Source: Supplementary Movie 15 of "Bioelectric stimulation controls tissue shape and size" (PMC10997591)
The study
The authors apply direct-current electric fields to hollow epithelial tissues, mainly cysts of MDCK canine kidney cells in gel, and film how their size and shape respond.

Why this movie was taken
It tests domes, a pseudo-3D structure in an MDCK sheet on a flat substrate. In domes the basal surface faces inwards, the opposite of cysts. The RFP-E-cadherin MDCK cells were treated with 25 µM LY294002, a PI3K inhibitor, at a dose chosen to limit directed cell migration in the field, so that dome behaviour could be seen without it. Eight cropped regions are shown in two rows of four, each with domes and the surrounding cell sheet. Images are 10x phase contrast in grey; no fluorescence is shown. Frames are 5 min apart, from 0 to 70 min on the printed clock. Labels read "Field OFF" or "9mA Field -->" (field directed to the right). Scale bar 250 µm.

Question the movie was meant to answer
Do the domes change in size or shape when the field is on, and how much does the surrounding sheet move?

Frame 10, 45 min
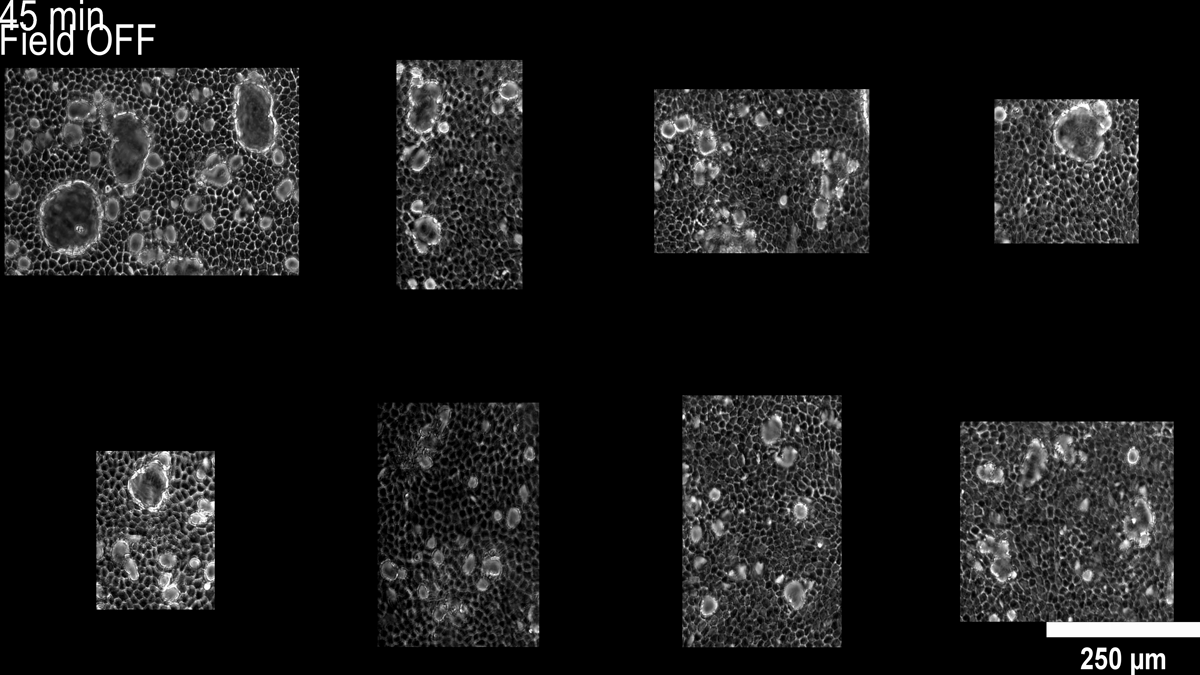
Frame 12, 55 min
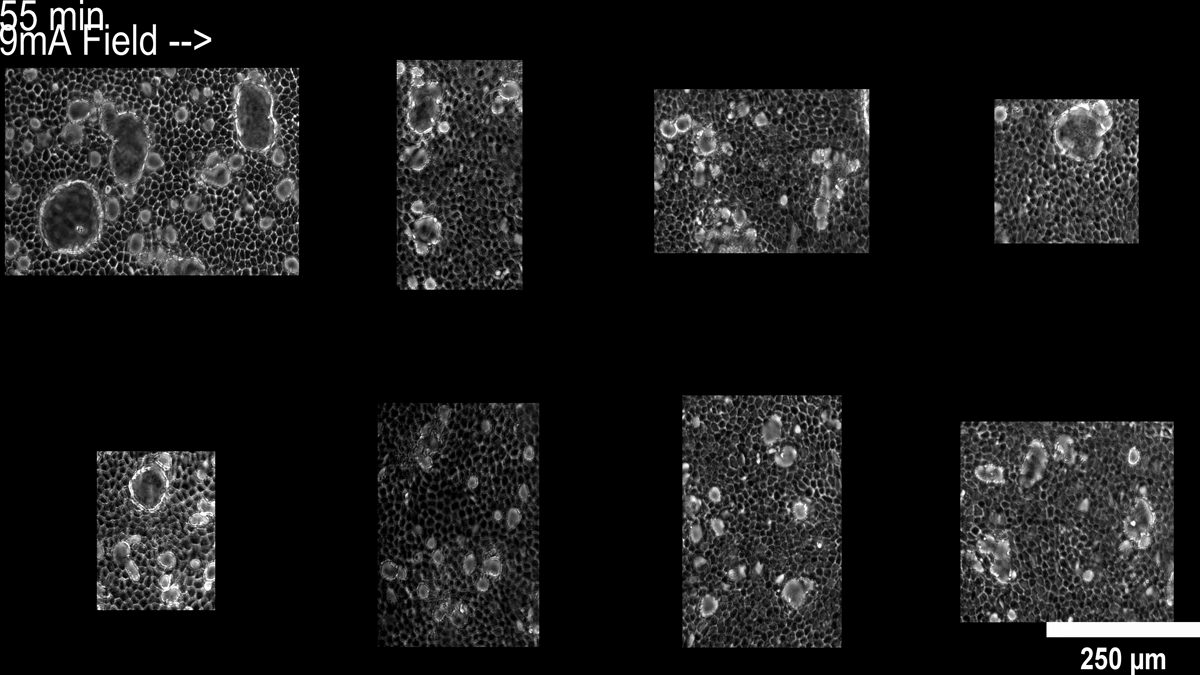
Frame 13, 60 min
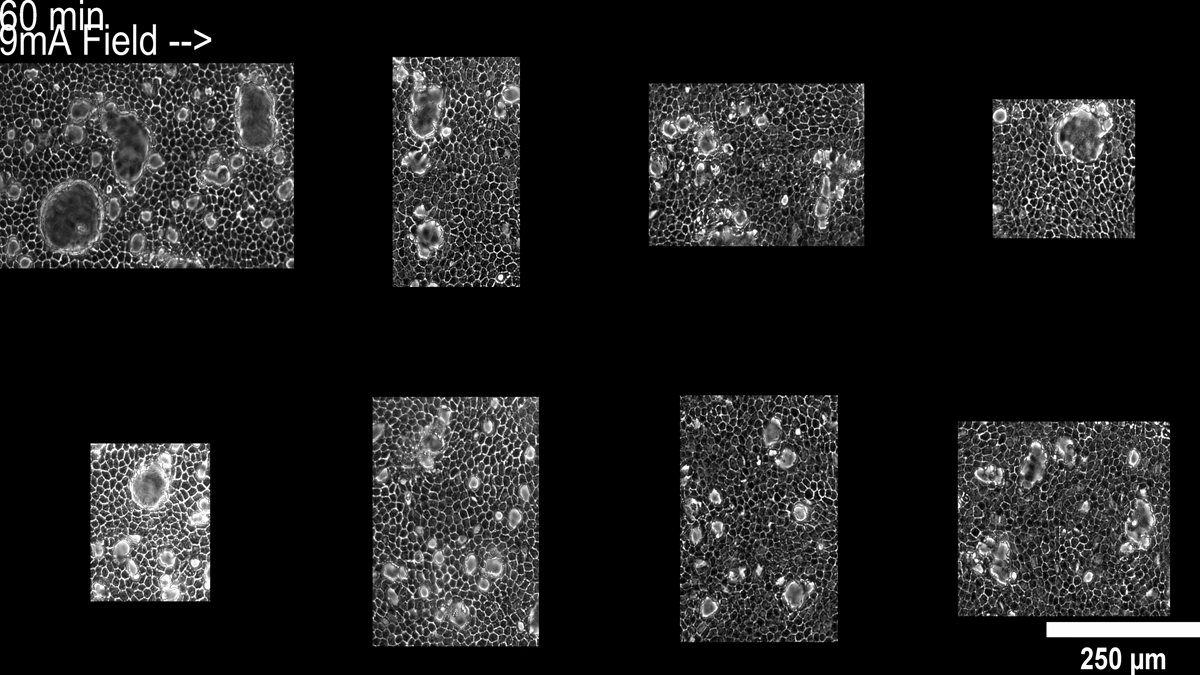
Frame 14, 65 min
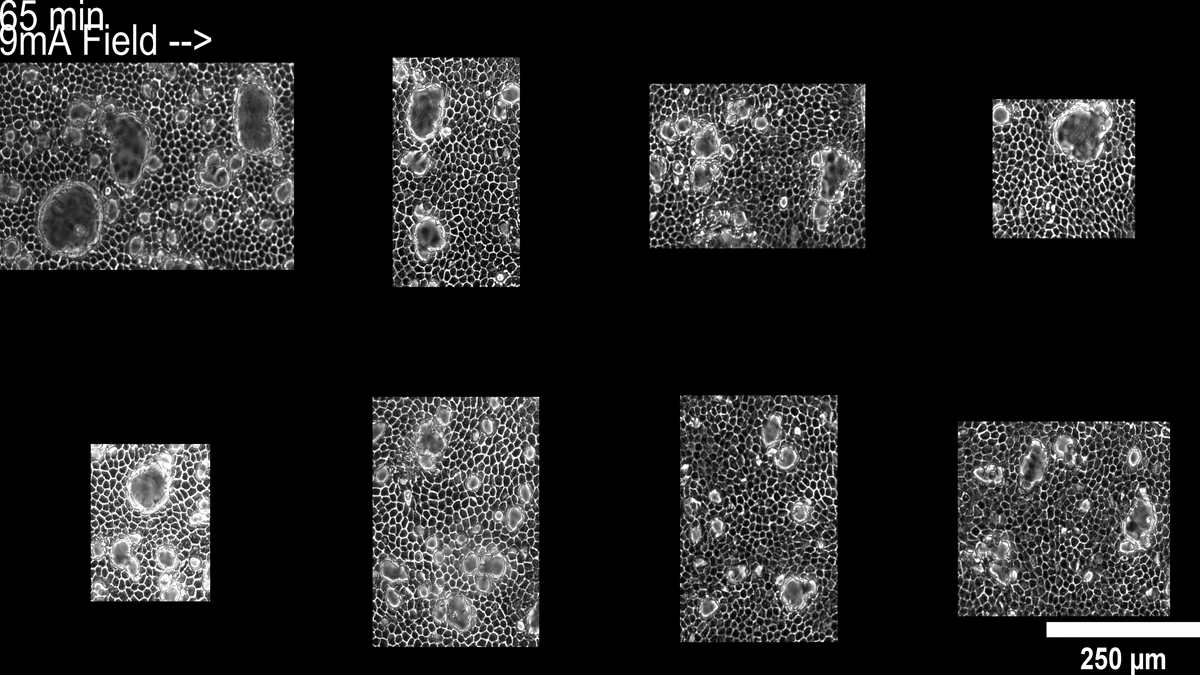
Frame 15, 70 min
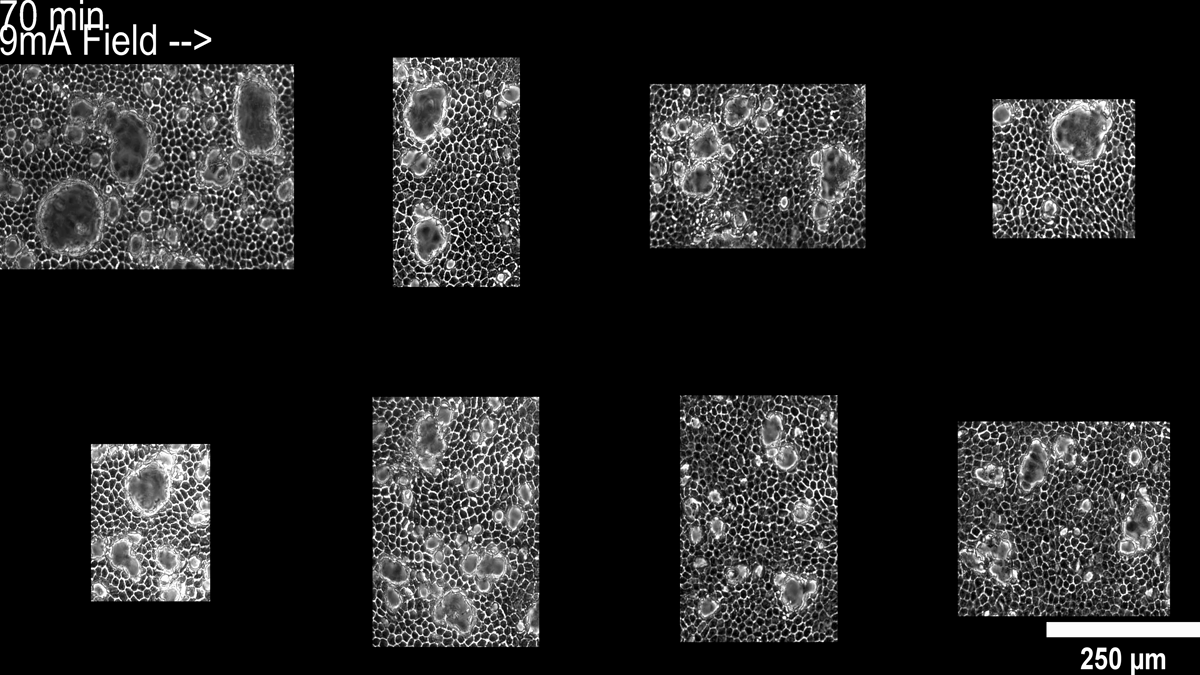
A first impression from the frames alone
Domes inflate with the field on although their polarity is the reverse of a cyst. Seen: after 50 min of steady or slackening domes, many widen together by 65 min and keep their gain at 70 min, with no consistent stretch along the field. Background: the basal surface faces the trapped fluid here, the opposite of a cyst. Established, if the study's cysts also inflate in the field as I understand from outside this movie: fluid would be entering both an apical and a basal lumen. Inference: simply speeding up the normal apical-to-basal pump would fill domes but not cysts. The field may instead act on whichever barrier faces it, for example through unequal ion entry and exit on the two sides of a closed compartment, with water following. In that case enclosure would matter more than polarity.

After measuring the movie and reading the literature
Kidney-cell domes swell in an electric field
In a drug-treated kidney-cell sheet, 7 of 11 outlined fluid-filled blisters clearly widened within about 15 minutes of an electric field coming on; the authors already report this swelling and already use it to argue that the direction the cells face does not set the direction of water flow.

Domes are blisters where an MDCK sheet has pumped fluid beneath itself, so trapped fluid faces the basal side of the cells; a cyst lumen faces the apical side. The reader saw domes widen with the field and argued that enclosure may matter more than polarity.

What is missing comes first. There is no field-free LY294002 record at 60-70 min, no height in this movie, and no inhibitor test on domes. Cause and mechanism are therefore untested here.

The widening itself is real in 7 of 11 outlined domes, all small or medium, with footprints 1.27-2.61 times the first field-on frame. Two others change weakly or uncertainly, and two of the largest hardly change (1.03, 1.05). In all seven growers the last frame exceeds every earlier area, although 6 of 8 fully traced domes had shrunk before the field. Field-off steps are quiet: 80 steps, median 0.997, only two reaching 1.08. All panels shift and brighten at 60 min, yet 0 of 8 domes grow at that step; 7 of 8 grow at the next and 8 of 8 at the last, when focus is nearly steady. Three outlines jump earlier, at 55 min, and brightness still rises up to 65 min, so exact onset is uncertain and a few per cent may be optical. There is no consistent stretch along the field and little sheet motion.

Footprint is not volume. Movie 14 supplies height for one field of view: flat until about 50 min, then a steep arch. Movie 13, without drug, goes the other way: domes deflate in the field and refill afterwards. Swelling is thus shown only with the PI3K inhibitor in these movies, which weakens a simple 'enclosure beats polarity' rule.

The reader's inference that a faster pump would fill domes but not cysts assumes one pump direction. MDCK-II sheets absorb towards the basal side, while cyst inflation falls with CFTR inhibition, consistent with secretion. A field boosting each tissue's own route could fill both; so could the authors' polarity-blind ion crowding. This movie cannot choose.

The source paper already reports the swelling, poses the polarity question, uses domes as the test, and warns they are not simply inverted cysts. A later device paper repeats cyst inflation only, in the passages read. What I add is a time course, a focus check and the weak response of large domes. Verdict: observation confirmed, interpretation partly supported, already in the source paper, low interest.

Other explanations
1. Field boosts each tissue's own transport (about 40% as mechanism). For: MDCK-II sheets pump apical to basal and pressurise domes; cyst electro-inflation falls with CFTR inhibition and, in mean curves, ouabain, consistent with secretion into the lumen. Both compartments would fill by their own route, so the reader's 'a faster pump fills domes but not cysts' does not follow. Against: in the top-quartile plot ouabain cysts still swell strongly; untreated domes deflate. Untested: inhibitors on domes.
2. Less leak at the dome edge from LY294002 or a still sheet (about 10% as mechanism). For: opposite outcome in Movie 13. No leak measure.
3. Spontaneous recovery or settling after assembly and perfusion (about 10% as cause). Against: shared onset, f15 above each dome's earlier maximum in 7 of 7 growers. A field-free control cannot be run here.
4. Focus or contrast change as the main cause (about 3%). Against: 0 of 8 grow at the largest focus jump, 8 of 8 at steady focus, side view in Movie 14. It may add a few per cent.
5. Sideways stretching by the field: not supported (2 up, 1 down, 4 flat).

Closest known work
PMC10997591 (opened, the source): same observation, same polarity argument, same class of mechanism. What is left as new is only a footprint time course with a focus check, the pre-field decline, and the weak response of the largest domes.
PMC13440421 (opened at keyword passages, 2026): repeats electro-inflation of cysts; colonies contract or expand with apical-to-basal or basal-to-apical fields; no domes in those passages.
PMC9050750 (opened at keyword passages): MDCK-II sheets pump apical to basal and pressurise domes, ouabain lowers flux; no applied field in those passages.
PMC3621860, PMC10690596: seen only as search results (Na/K pump stimulation in MDCK sheets; dome mechanics).

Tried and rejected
First outlines of P1 mid, P1 right and P4 failed and were redone with an elliptical band; P1 right stays unsafe. P8 right, P3 strip, P3 cluster, P6 bottom and P6 top outlines are unstable and not counted. Movie 13 low-texture area catches few domes; used only for direction (0.007 at field start, 0.000 at 180-260 min, 0.019 at 480 min). Movie 14 left dome height failed and the middle dome reaches the crop top. My earlier f14>f15 range for the growers (1.08-1.28) was wrong; it is 1.08-1.20.

